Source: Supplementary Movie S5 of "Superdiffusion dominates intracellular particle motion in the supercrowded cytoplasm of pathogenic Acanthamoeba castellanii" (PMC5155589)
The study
The authors film live Acanthamoeba castellanii, a free-living amoeba and human pathogen, with a high-speed camera. They track the cell's own particles (vesicles, granules, vacuoles; a few hundred nanometres to several micrometres) and test how cell locomotion, actin, microtubules and myosin II affect their motion.

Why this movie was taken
The file has no descriptive caption. From the order of the experiments it is most likely the amoeba treated with 40 µM nocodazole, which prevents microtubule polymerization, filmed from a few minutes after the drug was added; this is not certain, and another treatment is possible. Single panel, inverted phase contrast, no fluorescent marker; grey levels are optical contrast only. The paper attributes the white halo around the cell to its ellipsoidal shape. The green strip at the right edge is not explained. Recordings were made at 80 to 99 frames per second; many frames in this file are repeats, and no clock is printed. Scale bar 10 µm.

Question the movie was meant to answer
How do the amoeba and the particles inside it behave under this treatment?

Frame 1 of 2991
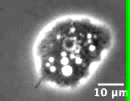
Acanthamoeba is a crawling cell that runs on actin. Polymerization at the cortex pushes out clear, organelle-poor pseudopods and spiky acanthopodia, while myosin II contracts the cortex and rear, and the granular cytoplasm flows along. Its vacuoles and granules are therefore moved by thermal jostling in a crowded cytoplasm, by bulk flow, and by motors on actin or microtubules. If this is the nocodazole cell, as seems most likely, the film tests what remains once microtubules can no longer polymerize. Crawling could persist on actin alone, while directed runs of particles along microtubule tracks should become rarer.

The amoeba is about 30 µm across, spread and rounded, with an intact outline. Round vacuoles up to about 4 µm wide, bright and so probably fluid-filled, crowd the half away from a smooth, vacuole-free lobe that may be a pseudopod. A thin process at the opposite end could be a retraction fibre or an acanthopodium; together they hint at a front and a rear, but one frame cannot show movement. The pale ring around a dense centre near the middle is probably the nucleus with its large nucleolus, although a vacuole with contents is possible. The largest vacuole may be the contractile vacuole, which only filling and emptying would confirm.

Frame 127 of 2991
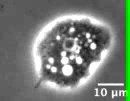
The amoeba is rearranging its contents without yet crawling: its outline, smooth lobe and thin process hold their positions while individual particles shift inside. The vacuole nearest the lobe drifts almost 1 µm, gradually rather than in a jump, while a smaller neighbour moves about 0.5 µm in a different direction. In the opposite half, the small vacuoles near the thin process also creep by about 0.5 µm. The column of large vacuoles and the probable nucleus hardly move.

Such uneven motion argues against the whole cytoplasm streaming as one. Small particles probably slip through gaps in the actin network and are pushed by local flow or myosin-driven fluctuations, whereas large vacuoles are held by crowding and cytoskeletal contacts. Thermal jostling may contribute, but the steady drifts hint at some active or flow-driven push. If this is nocodazole, that motion need not depend on growing microtubules, though surviving ones cannot be excluded. The largest vacuole keeps its size, so it has not shown contractile behaviour.

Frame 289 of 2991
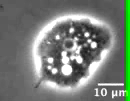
The amoeba remains anchored, with lobe, outline and thin process all in place, but late in the interval one of its particles sets off on a directed run. Opposite the lobe, a small granule that had been jiggling in place dims, then brightens, probably on changing depth, and moves about 1.1 µm toward the cortex in roughly the last 70 frames. Elsewhere motion is slower. The vacuole nearest the lobe shifts another 0.5 µm or so early on, then stalls, while its smaller neighbour creeps a similar distance away from the lobe. Beside the thin process, two small vacuoles move about 0.6 µm in roughly the same direction, one of them mostly late, but a third vacuole close by does not follow them.

Apart from the granule, motion is coordinated only very locally, probably because nearby particles share a patch of actin network or fluid. The large vacuoles shift only about 0.2 to 0.4 µm, as crowding would predict. The stall weakens my earlier hint of a steady active push on the lobe vacuole. The granule's start after a long pause looks more like a motor engaging or a local flow beginning. If this is nocodazole, actin or a surviving microtubule could carry it.

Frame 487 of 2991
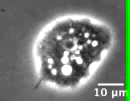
The amoeba keeps carrying the small granule in a persistent direction while its body stays in place. The granule that had just set off opposite the lobe covers another 3.5 µm or so toward the cortex, in uneven steps without turning back. Its path since leaving its resting place is close to straight, which makes a lucky diffusive path unlikely. A vacuole nearby shifts about 0.6 µm the other way, toward the probable nucleus, which argues against a broad stream. A motor on actin or on a surviving microtubule, or a narrow local flow, could carry the granule.

The vesicles packed beside the probable nucleus loosen into separate round bodies, and a dark, vesicle-poor gap opens next to them. The top vacuole of the column slides almost 1 µm, while the largest stays put at constant size. The vacuole nearest the lobe resumes its drift, about 0.7 µm, so its stall was temporary. Both moving vacuoles are about 2.2 µm wide, so only the largest bodies, about 3 to 4 µm, seem held in place.

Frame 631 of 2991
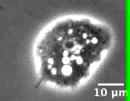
The cytoplasm on the lobe side of the probable nucleus now moves partly as a group, while the body still does not crawl. Three or four vacuoles and granules spread over several micrometres shift away from the lobe by about 0.5 to 1.3 µm, yet the nucleus and the largest vacuole stay put. My description of coordination as only very local was therefore too narrow. A patch of contracting actomyosin or slow fluid flow probably carries them. The vacuole nearest the lobe does not join: it moves about 1.1 µm across that direction, fastest late on, so the patch is not one rigid unit.

Near the cortex opposite the lobe, a small granule, probably the earlier runner, travels about 1.5 µm along the margin, then almost stops. Cortical actin may guide or snag it, but confined diffusion could look similar. Late on, a vesicle beside the nucleus packs back into its cluster, so the loosening was reversible; fusion cannot be judged. The largest vacuole still shows no contraction.

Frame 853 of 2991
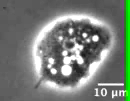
The amoeba still makes no net movement, and the group drift on the lobe side of the nucleus has faded, so whatever flow or contraction drove it was temporary. The vacuole nearest the lobe creeps a further 0.9 µm or so, fairly steadily, while its closest neighbours shift only about 0.3 to 0.5 µm. Unequal displacement over such short distances suggests a weak, compliant cytoskeletal network, probably actin, that lets each body move partly on its own.

The vacuoles below the nucleus exchange contacts. The middle vacuole of the column slides about 0.5 µm toward the vesicle cluster and pulls away from the one above it, while a cluster vesicle moves about 0.4 µm the opposite way from the nucleus and meets the neighbouring vacuoles. These now form a continuous chain, but phase contrast cannot separate touching from fusion. The nucleus and largest vacuole hold still, the latter without contracting. The cortical granule creeps under 0.5 µm, so its earlier run has not resumed.

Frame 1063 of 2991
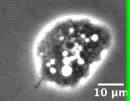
The vacuoles below the nucleus are reorganizing into a joined structure rather than just jostling. The beaded bodies between the middle vacuole of the column and the vesicle cluster straighten into a smooth, rod-like bridge about halfway through, and it persists. Meanwhile the vacuole at its far side becomes connected only by a narrow neck. Fusion or a membrane tubule drawn out under tension could produce this, but saturated contrast can make touching vesicles look continuous, so fusion remains unproven. The middle vacuole also comes to touch the largest one, which keeps its size.

On the lobe side, the body still does not crawl, yet the nearest vacuole and its two neighbours all shift away from the lobe by about 0.3 to 0.8 µm, one of them mainly late. A weak group drift has therefore returned, probably an intermittent actomyosin pull or flow. The cortical granule resumes briefly, slipping about 0.9 µm along the margin early, then stalls. Such stop-and-go motion fits transient tethering to cortical actin or passive confinement.

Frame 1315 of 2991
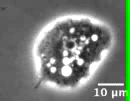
The rod-like bridge below the nucleus resolves back into separate beads, so the vesicles there were more likely packed in contact than fused. The arm toward the nucleus separates into rounded bodies first; the bridge stays continuous longer and shows constrictions only late. My "joined structure" was therefore too strong, although a tubule that beads up, or a change in focal height, remains possible. The vacuole at its far end rounds up, and the largest one keeps its size.

On the lobe side, the nearest vacuole now holds still while its two neighbours shift about 0.6 to 0.8 µm the same way, so even adjacent vacuoles are coupled only intermittently, probably through a loose actin network. A granule beside the nucleus dims as it moves roughly 1.3 µm toward the nuclear edge, probably leaving the focal plane. The cortical granule first backs up about 0.4 µm along the margin, then slips about 1 µm onward late. A single one-way motor would not give that reversal, so opposing pulls or shifting flow along the cortex are more likely. The amoeba still does not crawl, so body movement is not needed for this reshuffling.

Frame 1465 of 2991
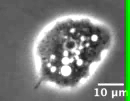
The amoeba still holds its shape and place while one vacuole near the thin process breaks ranks. It travels about 1.5 µm away from the process, after a slow start and without reversing, while its two neighbours hardly move. A local pull through actin is plausible, as is drift down a gap in the network. It looks ring-like midway before brightening again, so it probably also moved in depth. The cortical granule fades early and is lost, most likely out of focus, so its stop-and-go track ends here.

On the lobe side, the vacuole nearest the lobe again holds still, while one neighbour slips steadily about 1.2 µm away from its partner, which barely shifts. The bridge below the nucleus separates from the vesicle chain, leaving a short stub on the middle vacuole and a dark gap. This strengthens the case for packed vesicles over a fused tube, though a tubule breaking is still possible. The largest vacuole keeps its size, so contractile activity remains unseen.

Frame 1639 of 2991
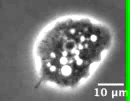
The vacuoles below the nucleus come apart further, and the way they part favours contact over fusion. The middle vacuole of the column slides about 0.9 µm away from the vesicle cluster, mostly in the first half of the interval, then slows. Its stub does not follow, but is left behind as a dim, separate body, while the vacuole closes into a smooth circle of much the same size. A vesicle that had been tethered only by packing would behave this way, though a membrane neck that severed remains possible. The vesicle chain nearer the nucleus meanwhile packs more tightly against the vacuole at its far end, so contacts tighten and loosen within a few micrometres.

Beside the thin process, all three vacuoles now shift away from it by about 0.2 to 0.7 µm, perhaps sharing a weak cortical pull. On the lobe side, one small vacuole dims, probably leaving focus. The amoeba still does not crawl, and its largest vacuole neither moves appreciably nor contracts.

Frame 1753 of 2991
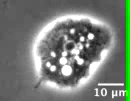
The vacuole nearest the lobe is moving again, now away from the lobe and toward the cell interior. It covers about 1.3 µm at a nearly even pace without turning back, while its closest neighbour shifts only about 0.3 µm and a smaller vesicle slips about 0.5 µm back toward the lobe. Such opposed motion rules out the whole region being carried as one stream. A local pull through actomyosin could drive it, but a slow diffusive drift or flow around the vacuole is possible too.

Below the nucleus, the body left behind by the middle vacuole fades to a diffuse patch, then reappears as faint, ring-like granules. It probably shifts in depth, which suits small separate vesicles better than a severed tube. Ring-like bodies also become visible beside the nucleus, most likely entering focus rather than newly formed. The amoeba still does not crawl, and its largest vacuole keeps its size and place.

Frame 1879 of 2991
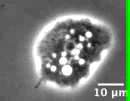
The vesicle chain below the nucleus is loosening at its outer end. Its last vacuole slides about 0.5 µm away, the connection thins gradually from the middle of the interval, and by the end the vacuole is round, much the same size, and joined only by a faint, narrow waist. This again fits bodies held by contact, although a thin membrane neck being stretched would look the same. A small granule meanwhile comes to touch the vacuole beside the one nearest the lobe, so contacts form as well as break.

The vacuole nearest the lobe keeps drifting inward by about 1 µm, slowing in the second half, while a small vesicle moves about 0.6 µm toward the lobe. This persistence makes a sustained local pull or flow somewhat more plausible, without identifying actin or surviving microtubules as its source. A blurred body beside the nucleus sharpens into a round vesicle as it shifts roughly 0.7 µm, probably entering focus; a faint arc appearing late near the cortex may be another. The cell body and largest vacuole remain in place, with no contraction.

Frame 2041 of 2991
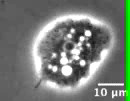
The vesicle packing below and beside the nucleus is rearranging again, with contacts opening in one place and re-forming in another. The last vacuole of the chain completes its separation: its waist fades over roughly the first half as it slides another 0.6 µm away, leaving clear cytoplasm between. The compact body on the lobe side of the nucleus opens into a ring- or wedge-like shape around a dark centre, then late on resolves into a small bright bead and fainter bodies. Several vesicles parting or leaving focus would explain this better than one vacuole splitting. Between the vesicle chain and the middle vacuole, a thin curved strand appears early and later looks beaded. The earlier separation there was therefore not final, and the strand keeps a membrane tubule possible alongside a string of small vesicles.

Near the thin process, two vacuoles creep away from it by about 0.5 to 0.8 µm, while the third stays put and dims. A vacuole above the nucleus shifts about 0.8 µm, mostly early. The vacuole nearest the lobe slows and moves only about 0.5 µm toward the upper cortex, so its local pull or flow was not sustained. The amoeba still does not crawl, and the largest vacuole does not contract.

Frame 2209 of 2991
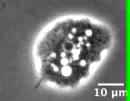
The vesicles are again trading contacts while the amoeba stays in place, and one of these contacts forms and breaks within the interval. A small granule on the lobe side joins a neighbouring vacuole early by a short bridge, holds for most of the interval, then separates as that vacuole shifts about 0.5 µm away from the lobe. Both remain distinct afterward, so this was probably docking or overlap, not fusion.

Beside the nucleus, the lower vesicle closes a gap of under 1 µm and packs into the main cluster. Near the thin process, the smaller of two vacuoles moves roughly 1 µm, gradually pressing against its partner to make a pear-shaped pair. Fusion remains possible in both places, but no rounding into one larger vacuole is seen.

The two vacuoles above the nucleus shift about 0.5 µm together, probably sharing a patch of network or flow. The vacuole nearest the lobe barely moves, and the largest shows no contraction. Mixed directions rule out one stream, but the smaller process vacuole's gradual, one-way approach points to a local push or pull more than to random jostling in a cage, without revealing whether any microtubules survive.

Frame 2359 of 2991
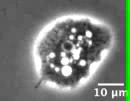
The pear-shaped pair near the thin process comes apart, so those two vacuoles had been pressed together rather than fusing. A constriction appears early, and by mid-interval they are two round bodies, the larger having moved about 0.5 µm away while the smaller hardly shifts. The third vacuole nearby rounds up, and a faint curved strand becomes clearer beside it, either a row of small vesicles or a tubule entering focus.

On the lobe side, a small vesicle travels about 1 µm toward the vacuole nearest the lobe, mostly in the second half, stretching into a wedge before narrowing. Two overlapping bodies or a deformed vesicle could give that shape. The vacuole nearest the lobe creeps about 0.5 µm to meet it, while a granule between them fades, probably leaving focus.

Above the nucleus, only the lower vacuole moves, about 0.6 µm, so its earlier coupling to its partner was temporary. The amoeba still does not crawl, and its largest vacuole does not contract.

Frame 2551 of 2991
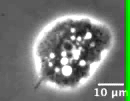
The vacuole nearest the lobe has exchanged one contact for another. The small vesicle that had been approaching it turns back, dimming early into a faint ring as it moves about 1 µm toward the lobe, and it probably also leaves the focal plane. That approach was therefore not the start of fusion. Meanwhile a faint body on the vacuole's inner side brightens against it from mid-interval, and the pair becomes teardrop-shaped late on. A docked granule, a short tubule or early fusion could each produce this; only rounding into one body would favour fusion.

Near the thin process, the smaller vacuole of the former pear-shaped pair moves about 0.8 µm away from its partner, which confirms they are independent. Above the nucleus, the lower vacuole shifts about 0.7 µm toward a neighbour, while the upper one moves little. The pale nuclear rim loses sharpness, more likely a change in height than in nuclear structure. The amoeba still does not crawl, and its largest vacuole does not contract, so these exchanges again need no body movement.

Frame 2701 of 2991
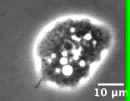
The two vacuoles above the nucleus meet and stay together, making this the best candidate yet for fusion, though not a proven one. The lower of the upper pair reaches its lobe-side neighbour, a narrow bridge joins them by mid-interval, and the waist then smooths into a short, slightly bent rod. Two fluid vacuoles sharing one membrane would be expected to round up eventually. This pair has not, so tight docking remains likely, as with the earlier bridge that resolved into beads.

The vacuole nearest the lobe stays drawn out on its inner side without rounding, which also favours a docked body over completed fusion. The small vesicle that turned back from it moves another 1 µm or so toward the lobe and brightens, returning toward focus. Near the thin process, a vacuole travels about 1.4 µm away from the process at a fairly even pace, joining the small bodies of the curved strand, while its partner shifts only about 0.5 µm inward. Local actin pulls or slow flow could explain this. The amoeba still does not crawl, and its largest vacuole does not contract.

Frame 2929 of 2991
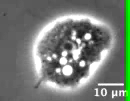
The two vacuoles above the nucleus become two round bodies again, so my best fusion candidate was tight docking. The rod kinks early, a waist returns by mid-interval, and the notch deepens as the lobe-side one slides about 0.6 µm toward the vesicle cluster, though their edges still almost touch. The uppermost vacuole meanwhile shifts about 1.4 µm toward the pair, mostly late, fading into a beaded shape, probably as it leaves focus.

The vacuole nearest the lobe loses its inward extension and rounds up by mid-interval. That meets my test for fusion, but without clear growth the docked body may equally have detached or moved in depth. The small vesicle beside it runs about 1.6 µm inward, then turns and slips back about 0.7 µm as it dims. The cluster's arm lengthens late into a taper toward a faint neighbour, either aligned vesicles or a tubule.

The amoeba has not crawled, and its largest vacuole has not contracted, throughout. Yet over the film its vacuoles tend to continue in the direction they were already taking for some 40 to 160 frames, before stalling or turning. Free diffusion or caging alone would not give that, so intermittent pulls or flow are likely. If this is nocodazole, they need no new microtubules, but surviving ones remain untested.

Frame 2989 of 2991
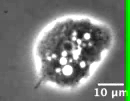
The vesicle cluster beside the nucleus switches contacts once more: its arm swings about 1 µm from the faint neighbour toward the lobe-side vacuole of the recently parted pair, meets it by mid-interval and stays joined by a narrow neck. The faint vesicle is left behind as a separate body, so the earlier taper was a passing alignment or contact. Aligned vesicles or a flexible tubule could make the new link; neither side rounds into the other, so fusion is not shown.

The uppermost vacuole sharpens from its beaded shape into a round body, which supports a shift in focus. The small vesicle near the lobe changes from a ring to a compact spot as it moves about 0.8 µm, probably also changing depth, while the vacuole nearest the lobe shifts only about 0.3 µm.

The amoeba ends the film uncrawled, its largest vacuole uncontracted. Local, reversible rearrangement therefore continues without locomotion, but its motors, and any role of microtubules, remain unidentified.

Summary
*Acanthamoeba* moves its contents by thermal jostling, cytoplasmic flow and motors on a cytoskeletal network. Here the cell keeps its outline, smooth lobe and thin process from frame 1 to 2989 (cell centre shifts about 0.1 µm or less), so this motion occurs without crawling. No clock is printed and frames repeat, so times are frame numbers.

One granule starts a near-straight run around frame 230 and covers over 4 µm to the cortex by 487, then slips along the margin in stop-and-go steps, once backing up (1063–1315). The vacuole nearest the lobe, about 2.2 µm wide, moves about 3.8 µm across the lobe's base by frame 853, then over 2 µm inward (1639–1879). Column vacuoles of similar size end within about 0.5 µm of where they began, so place matters as well as size. Neighbours briefly move together (487–631), then separate. The largest vacuole, about 4 µm wide, keeps its place and size, while the nucleus shifts only about 1 µm.

Vesicles beside and below the nucleus repeatedly join and part: a bridge at 1063 beads by 1315, and a pair joined by 2701 is two round bodies again by 2929. A crowded, compliant network with intermittent local forces, perhaps actomyosin, would explain this.

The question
The movie answers partly. The amoeba stays spread and intact without net movement, while its particles keep moving. Most moves are slow and uneven, but not random. Over lags of 40–320 frames, the mean squared displacement of ten tracked vacuoles grows with an exponent of roughly 1.2–1.7, mostly near 1.5, where free diffusion gives 1; successive steps point the same way more often than not. In other cells, such persistence in endosomes is read as active transport [PMC8394768]. Here a motor, a local flow or a slowly deforming network could each give it. Opposed motion at 1753 excludes uniform streaming there.

If this is nocodazole, such motion does not require continued microtubule polymerization. The treatment is uncertain, however. The margin forms no new pseudopods or spikes, whereas cells in three of the paper's other four films visibly change outline; their treatments are not identified here. The quiet edge could be a resting cell or reduced cortical actin activity, so the movie cannot assign the immobility to the drug. It includes no untreated cell, and microtubules are not visible.

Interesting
1. Vesicles form tight contacts that later release (1063–1315, 2209–2359, 2701–2929). They may dock or be tethered without fusing, or simply be crowded together. I am fairly sure the contacts reverse, but unsure of the cause. Membrane and fluid-phase dyes with confocal imaging would separate contact, tubule and content mixing.

2. Particle motion is persistent although the cell edge is still. Internal actomyosin, surviving microtubules or slow flow could drive it. The persistence is measured; its source is a guess. Tracking the same cell before and after actin, myosin and microtubule inhibitors, with a tubulin label, would discriminate.

3. The largest vacuole holds still beside mobile small ones and never empties. Crowding or actin anchorage could hold it. It may not be a contractile vacuole, or the film may be shorter than its cycle. The immobility is clear, its identity is not. A contractile-vacuole marker, longer filming and osmotic shifts would test this.

